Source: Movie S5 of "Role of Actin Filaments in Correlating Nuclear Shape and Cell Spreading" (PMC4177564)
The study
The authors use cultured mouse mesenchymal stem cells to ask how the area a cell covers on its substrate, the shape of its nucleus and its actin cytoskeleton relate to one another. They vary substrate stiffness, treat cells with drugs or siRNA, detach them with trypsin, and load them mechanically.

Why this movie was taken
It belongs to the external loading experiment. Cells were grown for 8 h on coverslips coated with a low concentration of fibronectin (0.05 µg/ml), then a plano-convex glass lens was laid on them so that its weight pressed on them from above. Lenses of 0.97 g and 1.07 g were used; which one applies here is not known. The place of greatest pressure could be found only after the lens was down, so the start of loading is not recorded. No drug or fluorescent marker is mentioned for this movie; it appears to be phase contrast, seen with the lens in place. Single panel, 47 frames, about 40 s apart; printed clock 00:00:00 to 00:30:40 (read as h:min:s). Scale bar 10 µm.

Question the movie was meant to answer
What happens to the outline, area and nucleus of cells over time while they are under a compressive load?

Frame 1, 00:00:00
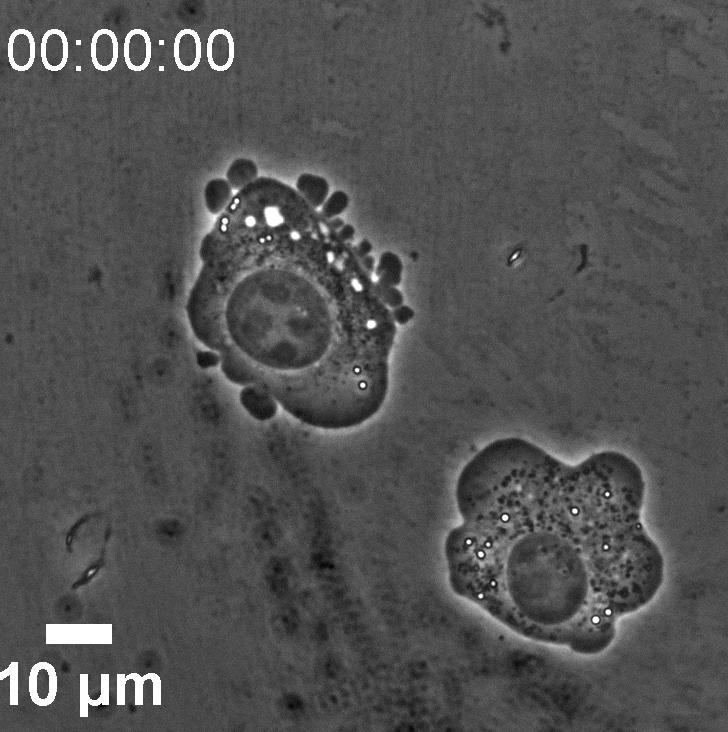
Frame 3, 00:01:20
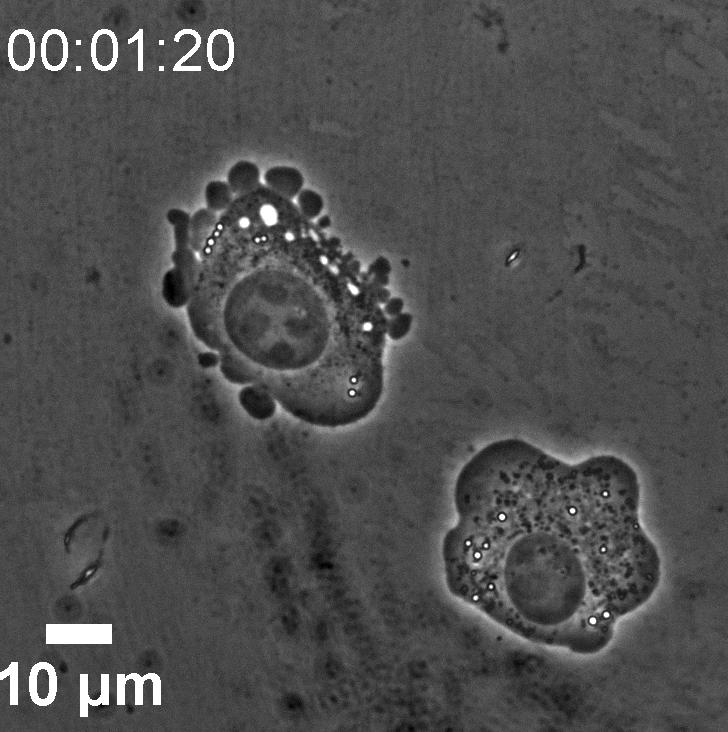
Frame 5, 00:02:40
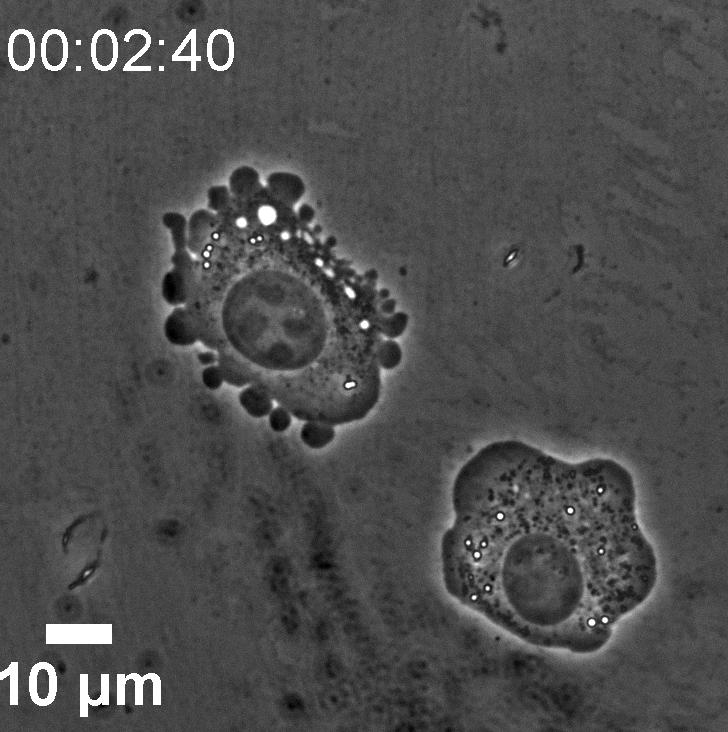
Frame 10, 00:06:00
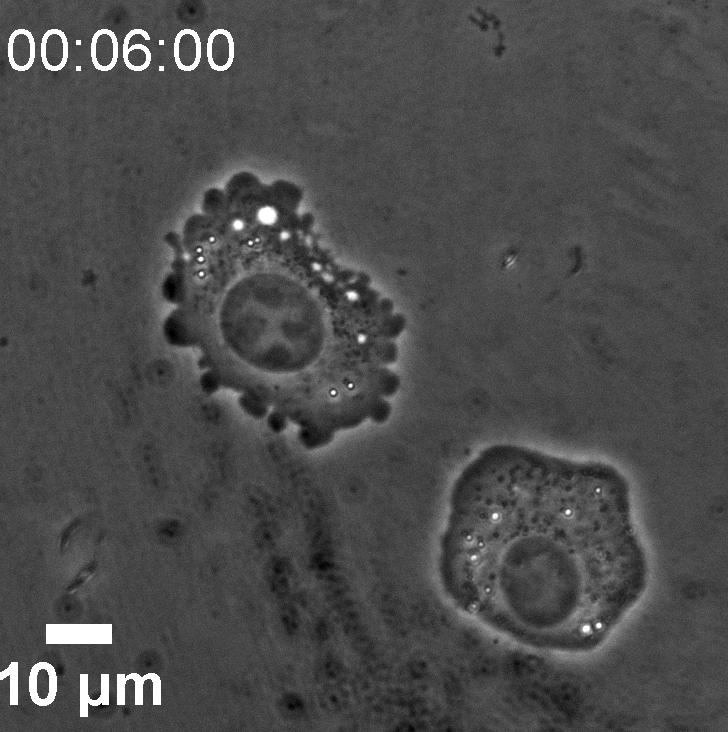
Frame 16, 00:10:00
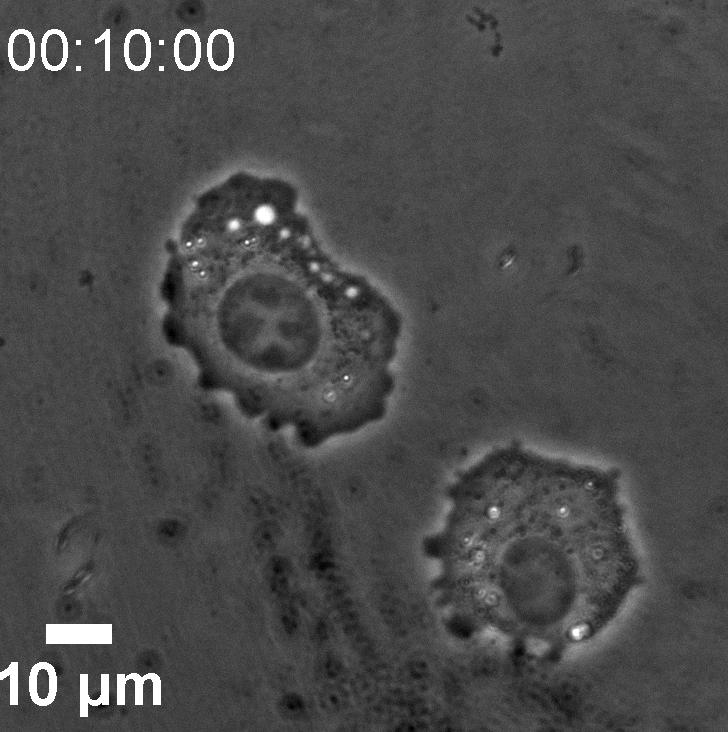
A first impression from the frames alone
Both cells pass through blebbing, bleb absorption and local thin-sheet protrusion in the same order, the lower one several minutes later. Seen: the upper cell blebs from frame 1, is nearly smooth by about 14:00 and sends out a thin sheet from about 14:40-15:20. The lower cell first blebs at about 6:40, has a nearly full ring by about 16:00, flattens it from about 20:00 and sends out a wisp or fan at 22:00-23:20. Established: poorly attached mesenchymal precursors can bleb and later combine blebs with lamellipodia. Inference: under continued load a cell may run a fixed recovery programme in which the cortex must heal before Arp2/3- or formin-driven protrusion can restart. This suggests a switch between pressure-driven and actin-driven edges, not damage alone. The background predicts no such sequence.

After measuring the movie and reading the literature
Squeezed stem cells bleb, smooth, then re-extend sheets
In one movie, two of two stem cells under a glass lens grew a ring of blisters that slowly flattened and then pushed out a thin sheet in one spot, the second about six to seven minutes after the first, but the sheets began before all blisters were gone, one sheet was replaced by a bulge, and whether the lens caused any of it is untested.

What cannot be tested comes first: this movie has no unloaded control on the same coating, no record of contact or pressure, and no markers. Cause and mechanism are therefore open.

What is seen is real, in two of two cells of one movie. The upper cell is already covered in blebs when recording begins and its ring is complete by about 4 min. On the clean part of its margin the bumps fall from about 16 px at frame 7 to 5 px at frames 23-25, and nearly vanish by frame 30. A faint fan appears at 13:20-14:00 and becomes a long arm. The lower cell starts with broad lobes. These pull in, its outline rounds and loses about 5% of its area, and the first small bleb follows at 6:40. A ring of bumps forms, fades, and a wisp emerges at 20:00. Sheet onset thus lags by 6-7 min. Focus is soft in frames 7-18, but the pattern survives refocus.

Several measurements speak against a fixed recovery programme. Sheets start while bumps remain in both cells: 11-14 on the lower cell's arc, and a scalloped flank on the upper. In the lower cell the fan is replaced by a dark bulb. The start is recorded in only one cell. Whole-edge healing is therefore not required before protrusion, though local healing remains untested.

Many later bumps fade in place over roughly 7-13 min, longer than the about 2 min retraction quoted for typical blebs. This was read from a map, not tracked bleb by bleb; one upper bump drifts and early lower-cell blebs are replaced. I claim slow fading, not a single standing generation.

The sequence repeats in none of four other movies. The one other lens movie shows a single spread cell with no blebs. Unloaded spreading cells offer only a loose resemblance.

The paper already reports short-lived extensive blebbing here and likens it to normal spreading. Its figures of this experiment give stills and mean areas. Bleb-to-lamellipodium change in mesenchymal precursors, load-induced blebs and adhesion-dependent switching are known. What is left is timing in two cells, and the possibility that blebbing ends under a maintained load, whereas in Dictyostelium it lasts until unloading. A settling lens could explain that too. I judge this an ordinary event in a less usual setting.

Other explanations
(a) Lens settling, tilt or creeping contact reaching the cells at different times. For: focus softens from frame 7, before the lower cell blebs at frame 11; background fades throughout. Against: no lateral sliding found, but vertical motion is not measurable; the upper cell smooths in the same interval. About 20%, can coexist with the main account.
(b) Slack membrane or contraction after lobes retract: in 1 of 1 cell where it can be seen, lobes pull in and area falls 5-8% around bleb onset. Against: no volume or tension measure. About 25%, overlaps the main account.
(c) Injury or dying blebs. Against: both cells resume protrusion and keep their nuclei to the end. About 5%.
(d) Defocus artefact. Against: persists after refocus at frame 19. About 2%.
(e) Obligatory shared cortex-healing checkpoint. Against: overlap 2 of 2, reversal 1 of 2. At most 7%.

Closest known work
Nearest: PMC4177564 (opened, source): short-lived extensive blebbing in this same movie, likened to normal spreading; no sequence or timing. Left as new: only the per-cell timing, the slow fading, overlap and bulb, in 2 cells.
PMC4773234 (passages opened): mesenchymal precursors show only blebs on seeding, later smaller blebs with lamellipodia; same kind of cell and order, over hours, no load.
PMC7007555 (passages opened): load on Dictyostelium gives blebs within 10 s, sustained while loaded, back to pseudopods 8-10 min after REMOVAL; here the return occurs with the lens apparently still on.
PMC8907972 (passages opened): compression gives lamellipodia in MDA-MB-231 and blebs in MCF7, not in sequence in one cell.
PMC4328143 (passages opened): confinement raises blebs at the expense of lamellipodia, the opposite direction.
PMC3989058 (passages opened, review): switching with adhesion and contractility.
PMC9016622 (abstract opening only): gentle compression reduces thrombin-induced blebbing.

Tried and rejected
Threshold segmentation took in debris and halo; areas discarded. Shortest-path contours leaked into debris and the upper notch. A check tracks most of the lower cell well but clips its late bulb and fails at the upper cell's notch and lower margin; of the upper cell only the 100-225 deg arc is used, without frames 12-22. My first draft spoke of a single generation of standing blebs; the angle-time map speaks against that (early lower-cell blebs are replaced, one upper bump drifts), so it is withdrawn. An apparent equal 13:20 bleb-to-sheet interval in both cells was rejected because the upper start is unrecorded. Lens sliding: none found, weak test. Searches for a compressed-cell bleb-to-sheet recovery found no exact match; the Norman 2010 paper was not found.

